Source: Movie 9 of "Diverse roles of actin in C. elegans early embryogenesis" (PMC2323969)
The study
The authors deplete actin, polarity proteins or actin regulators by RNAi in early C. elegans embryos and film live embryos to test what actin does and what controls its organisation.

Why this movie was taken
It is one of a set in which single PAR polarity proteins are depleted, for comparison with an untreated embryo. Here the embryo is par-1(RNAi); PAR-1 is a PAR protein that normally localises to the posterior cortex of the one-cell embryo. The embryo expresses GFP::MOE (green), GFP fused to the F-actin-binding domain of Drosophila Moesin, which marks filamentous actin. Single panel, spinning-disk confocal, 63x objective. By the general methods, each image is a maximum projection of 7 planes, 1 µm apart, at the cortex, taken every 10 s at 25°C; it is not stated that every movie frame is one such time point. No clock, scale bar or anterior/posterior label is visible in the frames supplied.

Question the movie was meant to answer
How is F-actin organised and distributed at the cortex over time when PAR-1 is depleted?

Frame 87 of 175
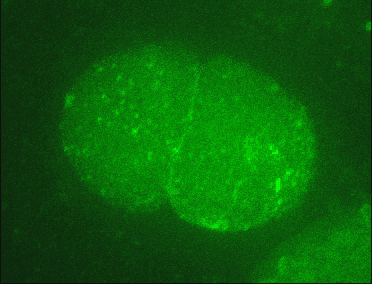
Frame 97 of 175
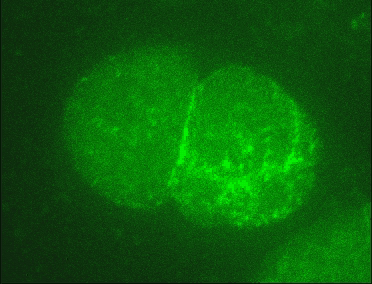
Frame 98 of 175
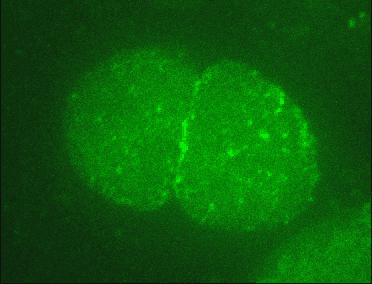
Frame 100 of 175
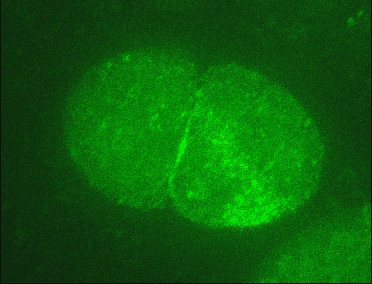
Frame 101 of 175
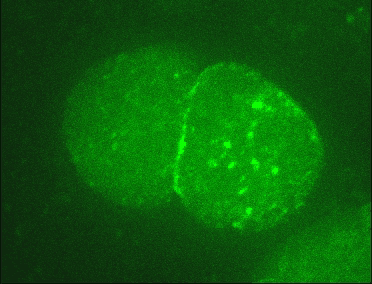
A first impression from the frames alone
Rhythmic mesh-to-foci actin cycles in one sister only. Seen: the anterior daughter repeatedly builds a broad F-actin mesh or band (frames 97 and 100), which gives way within about a frame to roughly ten compact foci (98, 101) and then clears (106). My notes put the peaks three to four frames apart, at shifting sites. The sister shows only dim foci. Frame 97 adds a long curved F-actin fold near the pole that joins the band, yet no furrow follows. Established: RhoA-driven pulsed contraction occurs in early C. elegans blastomeres, so pulsing itself may be normal. Inference: the unusual features are the strength, the cell-wide extent, the mesh-to-focus conversion and the strict difference between two nearly equal-sized sisters, which suggests that par-1 depletion leaves sister contractility unequal.

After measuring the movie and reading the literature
Strong actin pulses in one daughter cell
In the one PAR-1-depleted two-cell worm embryo filmed here, the presumed front cell repeatedly flashes patches of actin mesh about every third frame while its sister is much quieter; the one untreated embryo filmed shows no flashes of this size, but one embryo of each cannot show that losing PAR-1 is the cause.

The cause of this finding cannot be tested here: there is one par-1(RNAi) embryo, one control, no myosin or RhoA marker, and the rhythm test at the claimed frames is not significant (p = 0.09).

What is seen is clear. Between frames 78 and 108 the right-hand cell, presumed anterior because the one-cell actin cap lay there, repeatedly raises a patchy F-actin mesh that goes within one or two frames and returns elsewhere. Ten maxima occur, eight above threshold, 3.3 +/- 0.7 frames apart and up to 16% above the running mean. Variability is 6.7-7.2% against about 2% in its sister; both fall to 0.9-1.6% after frame 112. The sister, neighbour and background do not follow it, so lighting is an unlikely cause, although sister and neighbour share some fluctuation (r = 0.49).

The first reading needs narrowing. Only two of eight larger surges cover over 30% of the analysed area, and none is cell-wide. Spots sharpen in the frame after four of seven surges, barely in one, and fall after three; whether mesh condenses into foci is not resolvable. A regular clock is suggestive: p is 0.04 in a longer window, but random maxima also lie about three frames apart. The sister is quieter, not silent, and appears smaller.

None of ten blastomeres in five other movies surges as strongly. The control gives 1.3% and 1.2%; par-6 about 1%; cdc-42 and nmy-2 below 1%; par-2 1.4% and 3.0%. The par-2 value, with slow late peaks up to 6.5%, shows that sizeable swings are not unique to this movie. The refuting condition, an equally pulsing control, is not met, but a single control with different brightness and mounting is weak evidence.

The likeliest mechanism is ordinary RhoA-driven pulsing, by inference. The nearest paper I opened shows a RhoA pacemaker of about 30 s in the zygote. AB is also known to be tenser than P1, even when gpr-1 depletion equalises size, so unequal sisters are expected wherever some AB/P1 difference survives and do not themselves implicate PAR-1. The source paper reports abnormal, hyper-asymmetric actin in par-1 zygotes (n = 11), but its figure stops at first cytokinesis and no two-cell pulsing was found in the passages read. The closest pulse study could not be opened.

What is left as new is amplitude and one-sidedness in one embryo. Several par-1(RNAi) and control two-cell embryos, mounted alike and filmed at 1-2 s with actin, myosin and active RhoA, would decide it.

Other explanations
For the CAUSE OF THE LARGE AMPLITUDE: (a) embryo-to-embryo or imaging difference, about 60%: FOR, one embryo against one, brightness differs (mean 96 vs 67), mounting and optical coverage unmatched, background noisier here; AGAINST, normalised SDs are lower in all five other movies. (b) PAR-1 depletion exaggerates AB pulsing, about 20%: FOR, the 5x control difference and the paper's one-cell hyper-asymmetric actin (n = 11); AGAINST, no replicate and no rescue or second allele. (c) undetermined combination, or a general effect of disturbed polarity, about 20%: FOR, par-2 right cell is the next highest (3.01%); AGAINST, par-6 is not raised.
For the MECHANISM: focus or lamp artefact, under 5% (uncorrelated with sister, neighbour and background; structured meshes at changing sites; a tilt affecting one cell is not strictly excluded). Ectopic or failed cytokinesis, under 5% (the frame-97 fold is gone by 98-99; no furrow until about 155). Actin assembly waves that are not contractile, about 20% (no myosin marker; cannot be excluded).
For the PERIOD: irregular surges with no clock, or aliasing, about 40% (p = 0.09; close to the sampling limit).

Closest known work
Nearest opened: PMC5354522 (Nishikawa 2017), RhoA pacemaker with about 30 s period and pulsing myosin foci. Same kind of pulse and similar time scale; differs in zygote, myosin/RhoA probes, no two-cell or par-1 comparison in the passages returned.
PMC3254656 (Fujita and Onami 2012, opened): AB has higher cortical tension than P1; contact stays curved in 5 of 5 size-equalised gpr-1(RNAi) embryos, flat in 5 of 7 par-2 and 7 of 7 par-3. Same AB/P1 inequality; no pulses, no par-1 in passages returned.
PMC7279410 (review, opened): cites Michaux 2018 for a Rho oscillator outside the one-cell embryo.
PMC2323969 (source, opened): zygote only.
PMC7394549 (Pimpale 2020, abstract only): chiral flows in AB but not P/EMS divisions.
Probably closest overall but NOT opened: Michaux et al. 2018, J Cell Biol; my guessed id was not in the collection. From memory it images AB pulses.
Left as new: only the large size and one-sidedness of two-cell surges in a single par-1(RNAi) embryo.

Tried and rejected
First sister ROI spilled outside the cell and was replaced (a check on). ROIs in the other movies were placed from mean images or frame sheets and not overlaid for checking. Foci count did not separate mesh from foci (r = 0.90 at lag 0); grain was used, with modest support (+0.36 at +1 frame, 4 of 7 events). Interval regularity alone rejected as evidence of rhythm. Splices, saturation and flicker checked. nmy-2(RNAi) is quiet but uninformative as a myosin test because the control is also quiet and depletion is described as weak. No search found a par-1 effect on two-cell contractility; the index covers open papers only.

